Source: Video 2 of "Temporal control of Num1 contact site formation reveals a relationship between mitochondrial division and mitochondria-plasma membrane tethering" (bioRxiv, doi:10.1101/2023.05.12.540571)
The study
The authors build switchable versions of Num1, a budding yeast protein that anchors mitochondria to the plasma membrane, and ask how this anchoring relates to mitochondrial division. In RID-Num1, Num1 is split into two parts designed to be joined by rapamycin.

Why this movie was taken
It is part of checking the engineered Num1 against the native protein. Living RID-Num1 yeast treated with rapamycin (iRID-Num1) express Dnm1-GFP, the dynamin-related GTPase that drives mitochondrial division, and mito-Red, a matrix-targeted dsRed marking mitochondria. In the frames, green is presumably Dnm1-GFP and magenta mito-Red. Single panel, maximum projection. The stated timing is one image every 0.5 min for 10 min; no clock or scale bar is visible in the frames supplied.

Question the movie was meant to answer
Where is Dnm1 in these cells, relative to the mitochondria and the cell edge, and how does its distribution behave over time?

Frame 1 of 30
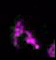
A budding yeast mitochondrial network is a set of matrix-filled tubules whose shape is set by fusion, Dnm1-driven division, transport and attachment to the cortex. Num1 provides the attachment: in other work it clusters at the plasma membrane, binding lipid there through its PH domain and the mitochondrial outer membrane through its other end. In RID-Num1 the PH domain is separate, and rapamycin joins it to Num1ΔPH-FRB-GFP; the rebuilt molecules then cluster into tethers (PMC11883241). The movie has nine successive images, which at 0.5 min spacing span 4 min, as stated for Video 1, in which rapamycin is flowed in. The GFP is therefore most likely this Num1 fragment, not Dnm1, and I read it that way below; nothing in the frames labels it.

At the start, the main cell's mitochondria are largely connected: mito-Red fills a long arm, an arch that appears to link it to a thick mass, and a rounded end beyond, possibly still joined by a thin neck. The thick parts could be swollen matrix or tubules overlapping in the projection. No cell outline shows whether the arm follows the cortex.

Num1-GFP is weak and spread along the network, with a faint patch outside the long arm. Some of it may be mito-Red overlap. No compact cluster stands out, as expected if most Num1 still lacks its PH domain, although when rapamycin arrived is unknown.

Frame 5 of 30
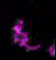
The mitochondria have remodelled rather than fragmented, within 0.5 min. The thick mass beyond the arch has gone from its earlier place, and a slender, curved tubule now runs from near the long arm past the place where the rounded end lay. A folded or bunched tubule probably straightened, with its matrix spreading along it, which favours overlap over fixed swelling in the earlier mass. The end may have stayed joined throughout or fused since; tubule identity cannot be followed across this gap. So large a shift in one interval suggests that this part of the network is held at few points or none.

The long arm keeps roughly its place while the inner network shifts. Some attachment there would explain this, but so would a thick mass that is simply less mobile.

Num1-GFP remains weak and diffuse: a faint patch persists outside the arm, and a small spot now lies just beside the curved tubule, on its outer side. This could be a first small cluster touching the tubule, since mitochondria drive assembly of a subset of native cortical Num1 patches (cited in PMC6080947), or only out-of-register signal. I see no clear division.

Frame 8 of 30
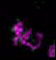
The curved tubule now reaches farther through the cell: instead of ending after its shallow arc, it turns back in a hook, thinner and dimmer in mito-Red toward its far end. At about 1 min, the tubule has probably lengthened or been drawn out, spreading its matrix thin; in other work, yeast mitochondria move along actin cables. Fusion with a fainter piece, or a segment that was too dim to see before, would look similar. The smooth bend suggests it follows the cortex, though the cell edge remains unseen.

The inner network has also rearranged, sending a short branch outward, while the long arm again stays near its place.

Num1-GFP remains in faint patches outside the arm. Another faint patch touches the outer side of the curved tubule's bend, farther along than the earlier spot; it may have moved with the tubule or assembled anew. An outer-side position is where a plasma-membrane tether would sit. The tubule beside it remains continuous. Brightness varies along the tubule's inner stretch, but at this resolution that does not establish constriction or division.

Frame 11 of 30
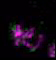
Num1-GFP is now concentrating into clearer patches, mostly on the outward-facing side of the network. At about 1.5 min the patch beside the long arm's upper part has strengthened as the matrix there drew back, and the one at the curved tubule's bend is brighter and nearly in place. That is what cluster formation at the cortex should look like once rapamycin restores Num1's membrane-binding end: diffuse molecules gather at fixed points. The cell edge is not visible, so the cortical position is inferred.

The long arm's upper end has shortened and its mito-Red has gathered into one bright mass, leaving Num1-GFP partly on its own there; a patch need not hold matrix against it. The arm's lower end holds position, so any anchoring looks local rather than along the whole arm. Matrix between the mass and the lower network is dimmer. A broad bridge joins the mass to the inner network, through fusion or overlap in the projection.

The hook persists but is dimmer. Mito-Red is weak beside the Num1 patch at its bend, yet no separated ends show division.

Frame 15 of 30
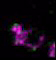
The network has gathered back along the long arm at about 2 min, so the upper end's withdrawal was temporary. Matrix again reaches the top of the arm and bulges outward into the place where Num1-GFP lay alone, and the dim stretch below the upper mass has refilled, so thinning in the arm need not mean a cut. The arm's lower end still holds its position. A mobile network pulled toward local anchors would behave this way, although tubules shifting or folding in depth could give the same projection.

Num1-GFP now caps the arm's upper end, either because the earlier patch moved with the mitochondrion or because matrix was drawn back to a Num1 patch and the signal condensed there. At the hook's bend, Num1 is a more compact spot, still on the outer side and within about a tubule's width of its former position. A cluster that tightens without travelling fits a tether at the plasma membrane. Faint mito-Red continues past it, so the tubule appears held there rather than divided. Matrix is concentrated at the hook's far tip and thin behind it, but I see no clear break.

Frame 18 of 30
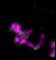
A second Num1 cluster is probably forming in the middle of the long arm. At about 2.5 min the upper mass meets the lower network through a dimmer, narrower stretch, and pale signal just below the mass shows Num1-GFP strengthening where it overlaps the tubule. The stretch still holds about half the matrix signal of the upper mass, and a comparable dip at about 1.5 min refilled, so this is a thinning and not yet a division. A tether gripping the tubule there could hold it while the masses on either side bunch up; tubules sliding apart in the projection would look similar.

The Num1 cap at the arm's upper end has largely faded, so that patch dispersed, spread or left focus; it was less stable than the one at the hook. At the hook's bend, Num1 has spread along the tubule and overlaps it more directly, still in nearly the same place, while the hook remains continuous. That is what a contact between a fixed cluster and a tubule should look like.

The neighbour's mitochondrion also has a dim waist, but no distinct Num1 spot marks it.

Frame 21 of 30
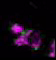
Num1 has condensed into two distinct clusters, one in the long arm and one at the hook's bend, at about 3 min. In the arm, a clear Num1-GFP punctum now sits where matrix has thinned sharply between the upper mass and the lower network. The remaining matrix signal along the best connecting path is about a third of that in the upper mass, so the two parts have nearly separated without a proven cut. Both sides have also become more compact. Division at or beside the new contact is possible, since Num1 is needed for normal division rates in other work (PMC11883241). Matrix squeezed or drawn away from a tethered point, or tubules pulling apart in depth, would also fit. Dnm1 is probably not labelled here, so its arrival cannot be judged.

The hook has drawn inward and its far limb has become diffuse, while its link to the lower network has dimmed. Its Num1 is again a compact spot, close to its former position on the outer side, with the brighter matrix lying inward of it. Num1 is therefore held in place more firmly than the tubule, as expected of a cluster bound to the plasma membrane, although the cell edge remains unseen.

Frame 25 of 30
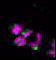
Both Num1 clusters have strengthened in nearly the same places. At about 3.5 min the one at the hook's bend is roughly twice as bright as half a minute earlier, while total GFP in the cell has changed little since the start. Gathering of existing Num1 into clusters explains that better than more protein or a brighter image.

The hook's far limb is bright again and rises from beside its cluster, so its earlier fading was not lasting loss; matrix flow or movement in depth could explain it. Matrix at the bend is also brighter, consistent with a tubule that moves while one point stays held. The hook's link to the lower network is dim and unresolved.

The separation in the long arm has lasted. The upper mass remains apart from the lower network, with matrix signal along the best connecting path down to about a quarter of the mass's. Division is likelier, though a thin neck could remain. The two parts have not drifted apart, perhaps because each is held locally or because they are still linked. The Num1 cluster here lies against the inner branch, with a weaker patch along the branch's outer side, so it may now tether that branch or the end of a cut tubule.

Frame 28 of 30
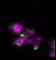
The two Num1 clusters persist to the last image, at about 4 min, while mitochondria keep moving around them. In the long arm the cluster is now a bright, compact punctum beside the inner branch, between the upper mass and the lower network, about a tubule's width from where it lay before. It may bridge both parts to the same cortical site or hold only one of them. The matrix remains largely separated, with only a weak connecting path, so division is likely but not proven.

The hook has lost its clear upright limb, leaving dim, diffuse matrix drawn inward. Retraction or a tilt in depth could explain this, with general dimming contributing. A small piece of matrix now lies between it and the lower network, either a fragment or part of their link. Num1 at the hook's former bend has not moved despite this reshaping, although it is dimmer than in the previous image. This is the best evidence yet that the cluster is fixed independently of the tubule's shape, as a plasma-membrane anchor would be. Whether it still grips the mitochondrion is less clear: some matrix touches it, but the bulk lies inward.

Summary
RID-Num1 tethers form when rapamycin joins the PH domain to Num1ΔPH-FRB-GFP and the rebuilt molecules cluster (PMC11883241). This file is most likely Video 1, with the two files exchanged: it holds nine distinct images, matching 4 min at 0.5 min spacing, whereas the paper's other file holds 20, close to 10 min, and shows many compact GFP puncta from its first image. The GFP here is therefore probably Num1, not Dnm1. At 0 min the network was largely connected and Num1-GFP was weak and spread out. By 1 min (frame 8) a curved tubule had extended into a hook with faint Num1 outside its bend. Patches then strengthened: the one at the arm's upper end peaked at 2 min and faded, while the hook's tightened in place. From 2.5 min (frame 18) a second cluster formed where the arm's matrix was thinning, and the arm had nearly separated there by 3 min. Both clusters were brightest at 3.5–4 min. Total GFP in the cell varied by no more than about 15% around its mean and did not rise steadily, so existing Num1 probably gathered. Division in the arm is likely but unproven.

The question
The movie probably cannot say where Dnm1 is, because its GFP most likely marks Num1. It answers the Video 1 question in part: few stable clusters emerge from diffuse signal, on the outer side of a tubule or against a branch, and stay nearly fixed while mitochondria move. This supports cortical tethering, but no cell edge is visible. In the other file, probably the Dnm1 movie, about 30–70 puncta are detected per image across several cells, at least 86% on or beside mitochondria, and many line the outer rim of networks that probably follow the cell edge; without an outline, cortical position is not proven there either. If the GFP here were Dnm1 after all, a spot seen near one place for 3 min would be unusual: Dnm1 puncta at constriction sites come and go over about 10 s (PMC3654481). One cell without a rapamycin-free control cannot show that the drug caused the clustering.

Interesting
1. The cluster at the hook's bend stayed within about a tubule's width from 1 to 4 min and its peak rose about 2.6–4 fold, while the hook lengthened, faded and drew inward. It is probably a plasma-membrane anchor. I am fairly sure of its position, less sure of its identity. Imaging with a plasma membrane marker in 3D, with and without rapamycin, would test this.

2. The arm's matrix thinned and stayed thin where the second Num1 cluster grew. The tether may promote division or simply pin the tubule while matrix moves away. I am moderately sure of the coincidence, not of a cut: the connecting signal fell from about half to a quarter of the upper mass's but did not vanish, and an earlier dip refilled. Dnm1 and an outer-membrane marker imaged together with Num1 would separate these.

3. Not every Num1 patch matured: the arm's upper patch condensed at 2 min and then weakened. Num1 may need lasting mitochondrial contact to cluster, or the patch left focus. My confidence is low. Counting patches that persist with and without mitochondrial contact would test it.

